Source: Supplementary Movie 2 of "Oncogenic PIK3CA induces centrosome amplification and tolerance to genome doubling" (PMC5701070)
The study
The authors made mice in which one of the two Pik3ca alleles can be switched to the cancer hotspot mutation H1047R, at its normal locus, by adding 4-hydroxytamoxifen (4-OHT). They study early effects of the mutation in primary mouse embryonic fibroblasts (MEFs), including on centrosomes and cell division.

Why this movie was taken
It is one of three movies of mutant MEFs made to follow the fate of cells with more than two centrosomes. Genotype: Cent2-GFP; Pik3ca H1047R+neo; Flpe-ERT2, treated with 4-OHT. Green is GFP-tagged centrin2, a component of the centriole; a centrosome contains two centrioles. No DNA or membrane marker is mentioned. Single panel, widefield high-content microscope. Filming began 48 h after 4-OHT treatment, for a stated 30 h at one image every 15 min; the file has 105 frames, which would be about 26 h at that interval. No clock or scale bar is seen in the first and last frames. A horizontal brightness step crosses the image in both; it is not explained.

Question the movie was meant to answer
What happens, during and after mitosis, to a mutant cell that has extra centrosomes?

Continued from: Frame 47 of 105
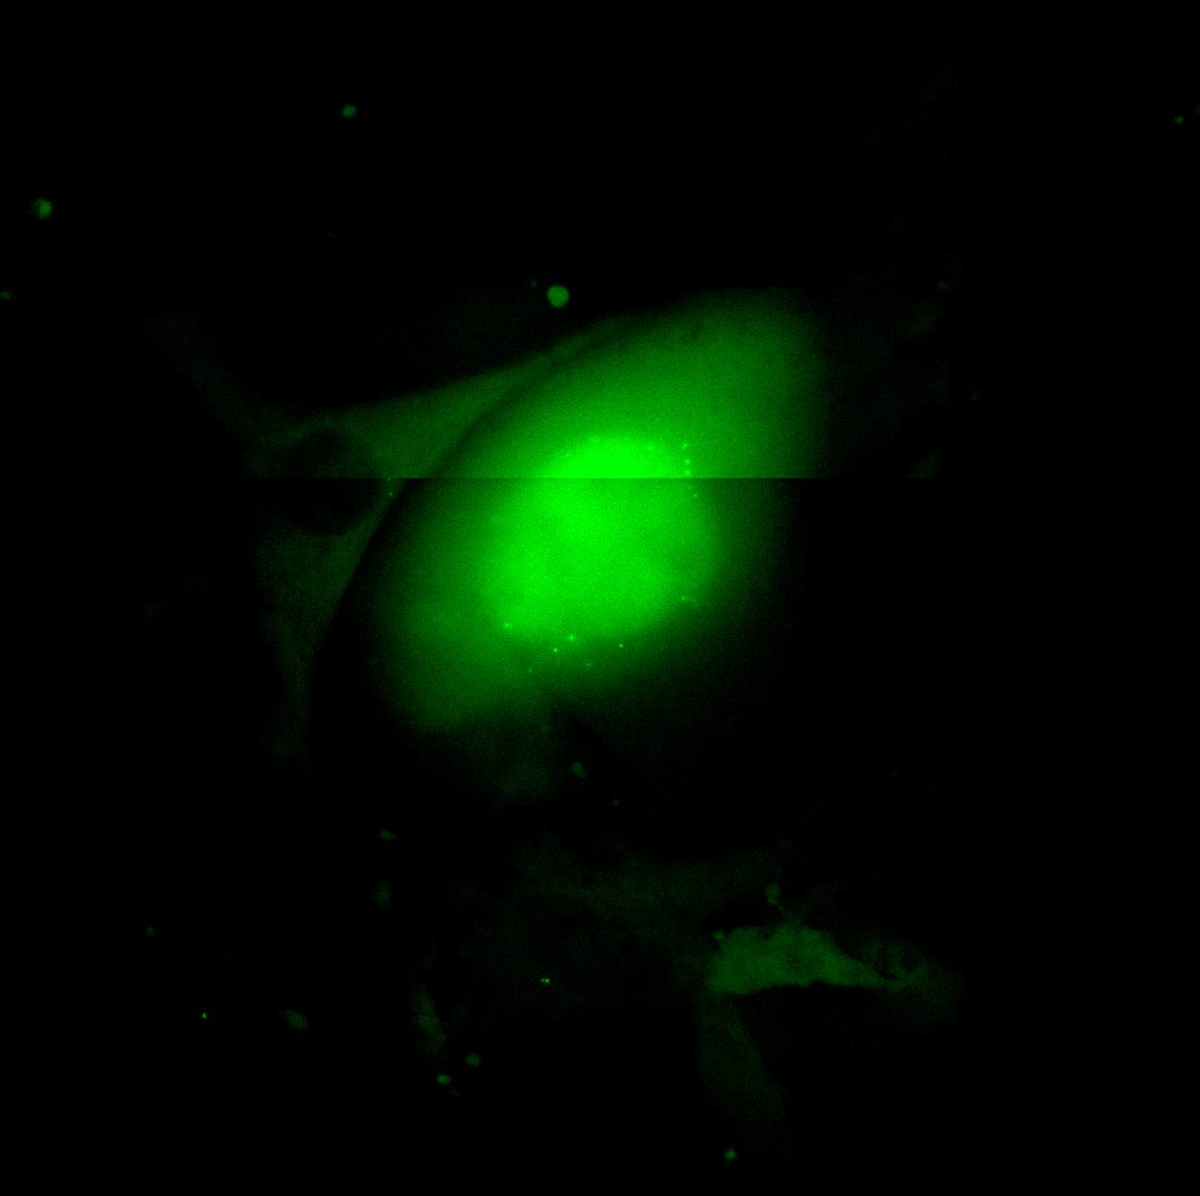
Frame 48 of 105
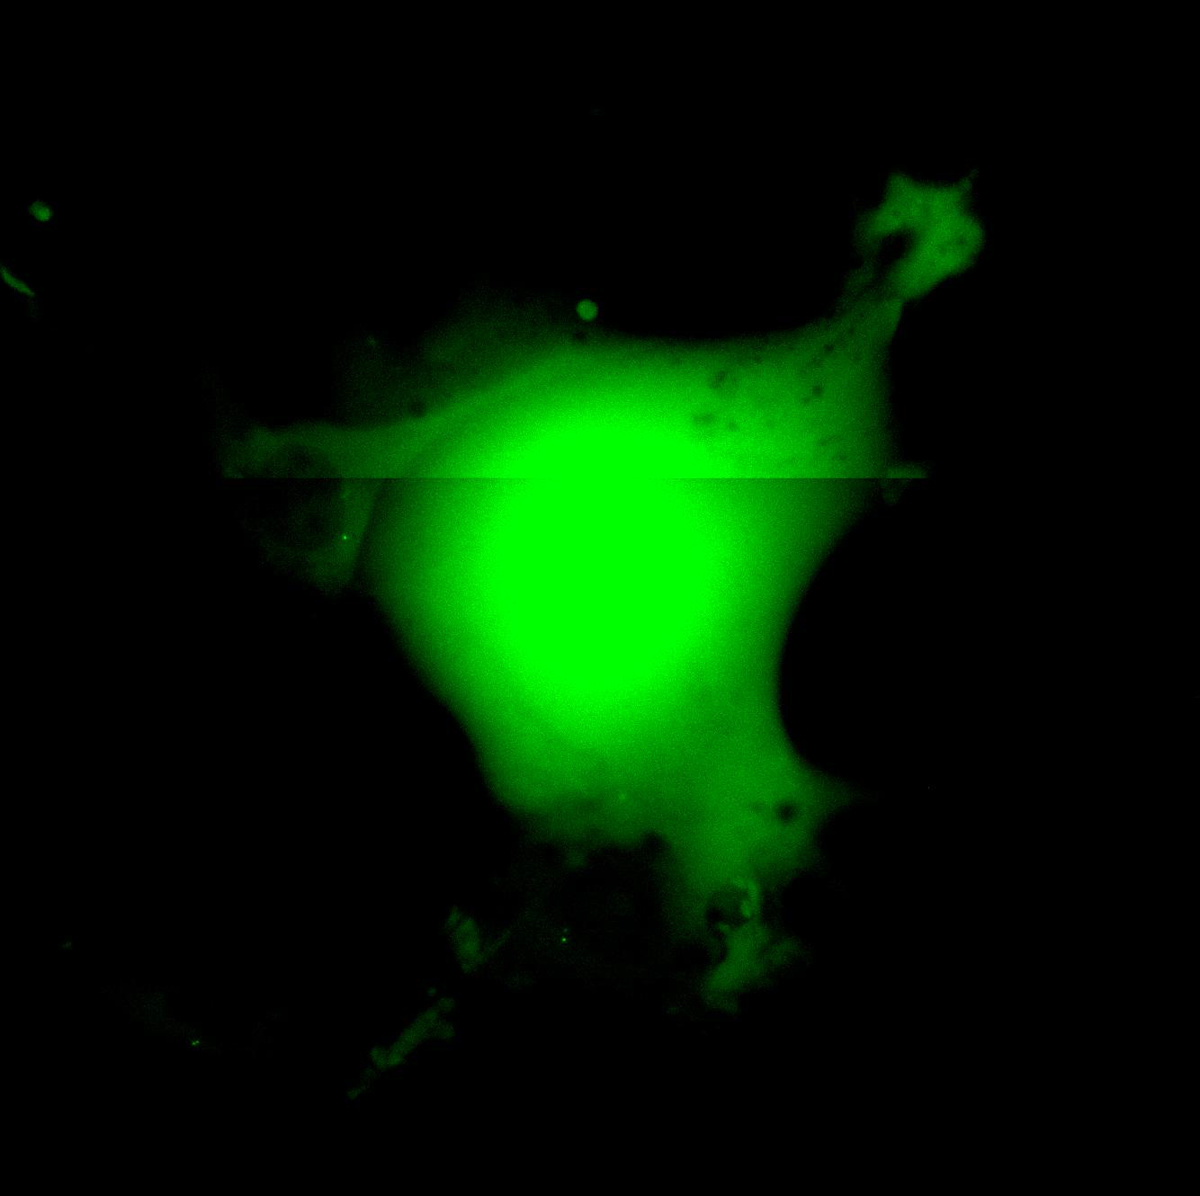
The mutant cell has thickened further around its middle but shows no sign of division: centrin2-GFP signal peaks in one broad, rounded central mass, with no cleavage furrow and no second daughter. The former nuclear outline is no longer visible. That fits nuclear envelope breakdown and mitotic rounding, in which cortical myosin and osmotic pressure lift the cell body, but saturation and blur prevent confirmation.

The cell's periphery is still flat and attached. Inward-curving edges stretch between broad extensions, one ending in a ruffled, lamella-like tip, as expected of a contractile cell pulling on adhesions. These margins were probably there before but too thin to show, and become visible as retracting cytoplasm piles up in them. That makes incomplete rounding the simpler reading; early re-spreading after a failed mitosis is the alternative. A focus change is unlikely, because a neighbour's pair of centrin2 dots stays sharp. The mutant's own centrosomes are hidden in its saturated body, so spindle-pole number cannot be judged.

Debris stuck to the dish stays in place and loose debris moves no farther than usual, so nothing suggests that more than one interval passed.

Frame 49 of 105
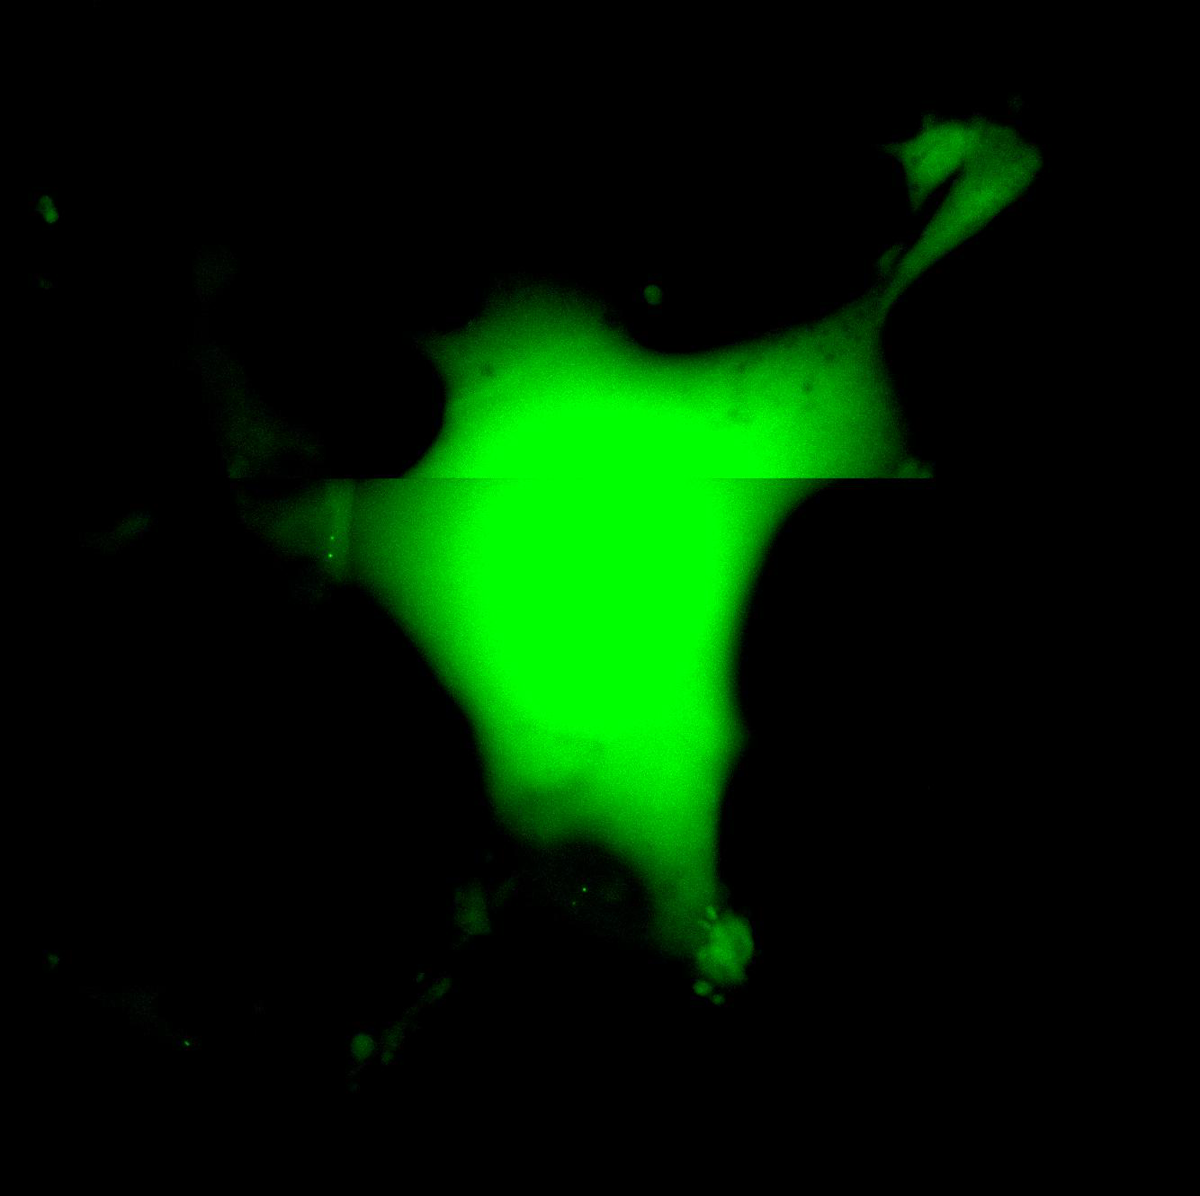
The mutant cell is pulling in more of its margins and thickening its body, which favours continued rounding over the early re-spreading I considered in the last note. Saturated centrin2-GFP now fills more of the cell body, while the spread foot beside the lower neighbour shrinks to a beaded knob and the nearby edge curves inward. Myosin contraction combined with adhesion release would produce this, and mitotic cells commonly stay tethered while they round.

Retraction is uneven. The long process has a narrower stalk, and its forked tip reaches farther out, while a blurred, probably thick lobe bulges from the opposite shoulder. Some protrusion therefore continues, so re-spreading is not excluded.

No furrow separates daughters: the inward-curving edges lie between attached extensions around one thick body, and need not mark a multipolar division. Neighbours still show sharp pairs of centrin2 dots, so the mutant's centrosomes are probably hidden by its saturated signal rather than lost.

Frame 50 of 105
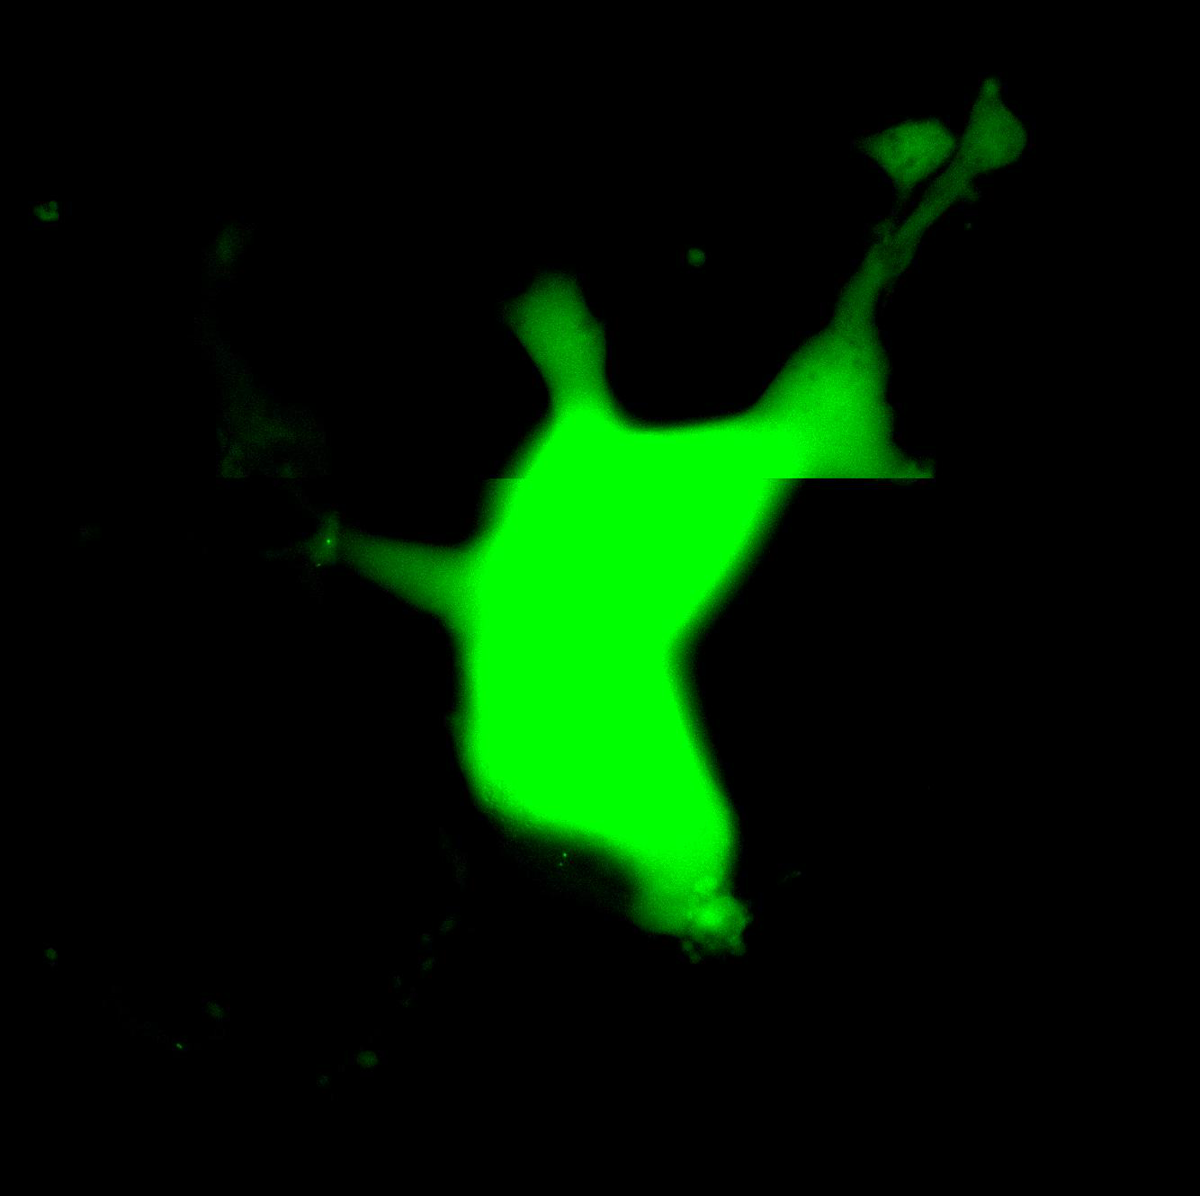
The mutant cell is now rounding in earnest. Within one interval it draws its flat margins into a thick, saturated body, leaving narrow tethers where sheets of cytoplasm had been. Its edges retreat between anchored tips while the tips stay nearly in place, as expected if cortical myosin pulls inward while some adhesions hold. In other cells, such tethers guide later re-spreading. The shoulder lobe I took for possible protrusion is now a blunt-ended tether, so it was probably an attached margin left behind, which weakens re-spreading further. The long process thins and its two tips separate more clearly, although one still pushes out a small point.

The body is not a sphere but elongated and bent, with a new notch on one side. This could be an early one-sided cleavage furrow, but the opposite side shows no matching ingression. Tension between anchored ends would also bend the edge. Saturation still hides the centrosomes, so spindle-pole number remains unknown.

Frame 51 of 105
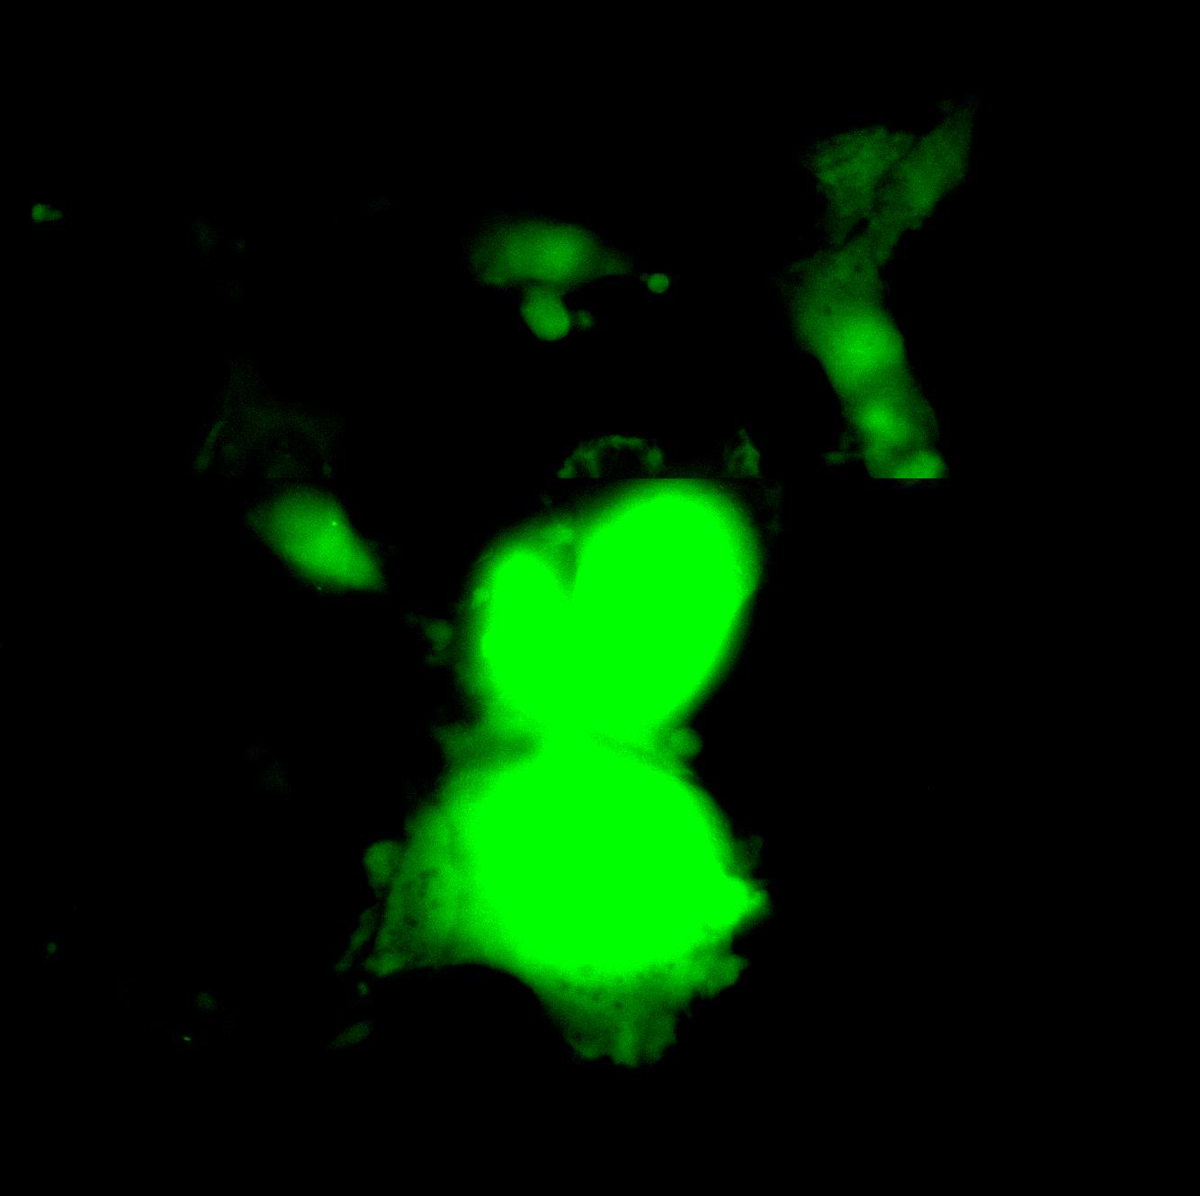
The mutant cell appears to be dividing, and into more than two parts. A constriction now pinches the body from both sides into an upper and a lower mass, as expected of an actomyosin cleavage furrow. A bright bridge still joins them, so abscission is not shown. The one-sided notch in the last note was therefore probably an early furrow. A second cleft cuts partway into the upper mass, leaving unequal lobes. Three lobes fit a multipolar spindle placing several furrows, but hidden centrosomes and chromosomes leave this unproven, and blebbing or overlap could mimic the cleft.

The lower mass is already extending a ruffled, lamella-like sheet, suggesting Rac-driven re-spreading at mitotic exit. A furrow within one interval is not unusually fast: other mutant fibroblasts filmed for this study also go from an undivided body to two between successive frames, but without a second cleft.

Meanwhile the tethers seem to have broken from the body and shortened into rounded or beaded pieces, probably nucleus-free cytoplasm, though thin links could be too faint to see.

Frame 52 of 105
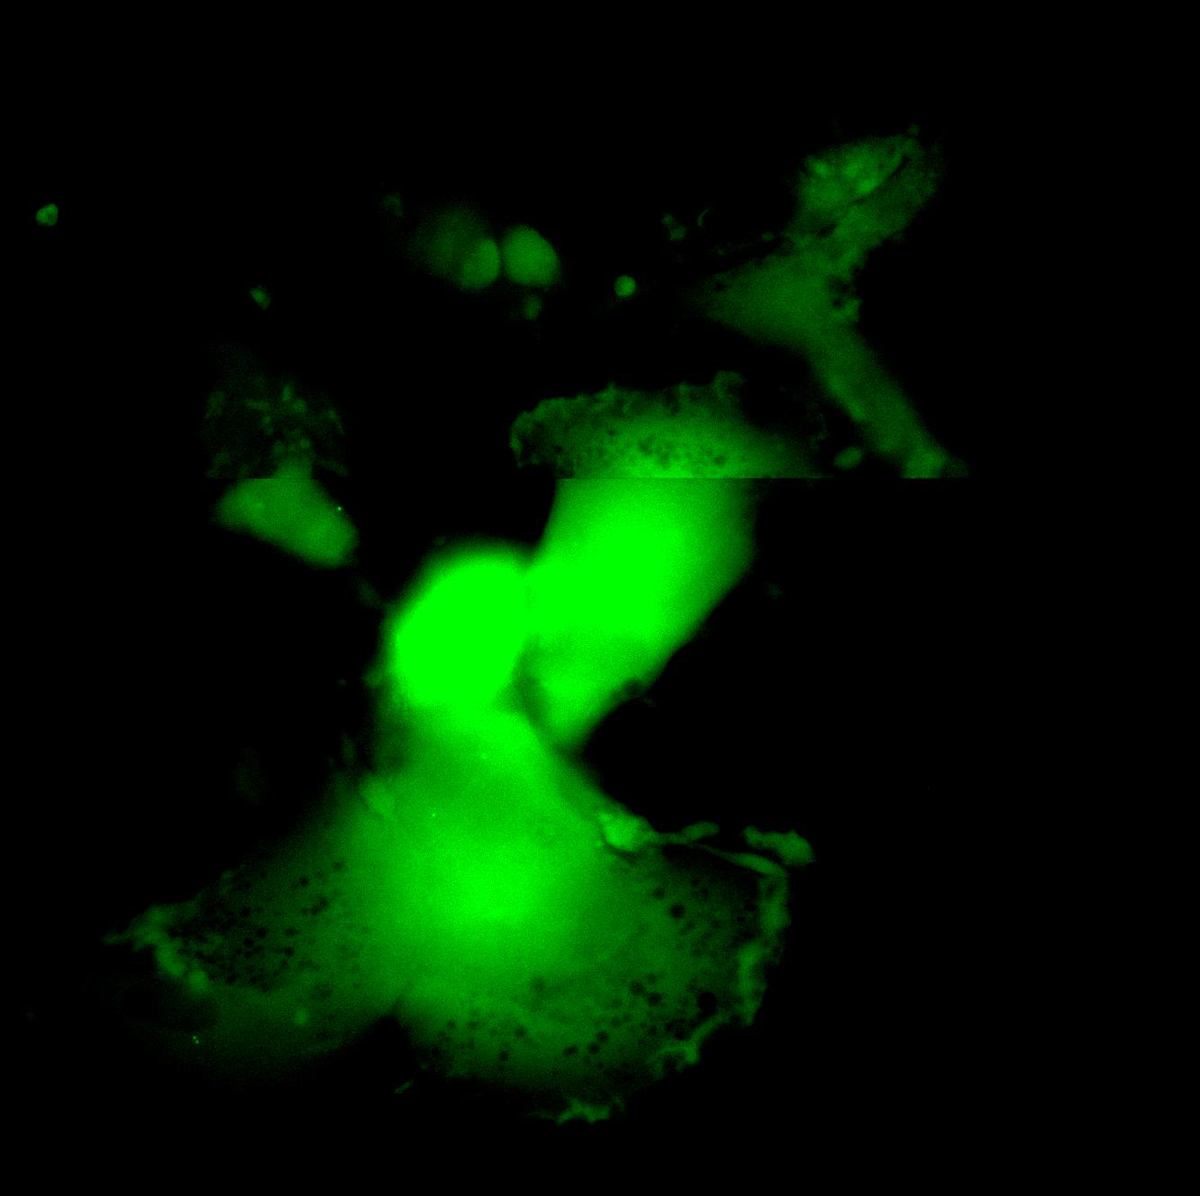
The mutant cell is leaving mitosis as three bodies, which strengthens the case for multipolar division. The cleft noted in the upper mass has deepened to separate a small rounded lobe from a larger one, making a bleb less likely. The larger lobe also tapers away from the lower body, with a dark seam between them, as furrows would leave. The small lobe still merges optically with the lower body, so it could be a third daughter or part of that one; abscission is unproven.

Re-spreading is uneven. The lower and larger upper bodies push ruffled lamellae away from the division site, probably by Rac-driven actin assembly as cortical tension falls, while the small lobe stays thick and round. GFP-poor holes in the lamellae could be macropinosomes, which PI3K activity promotes, or other vesicles.

As the lower body flattens, a few centrin2 puncta reappear. They are too few to reveal how the extra centrosomes were shared, and nuclei remain unresolved.

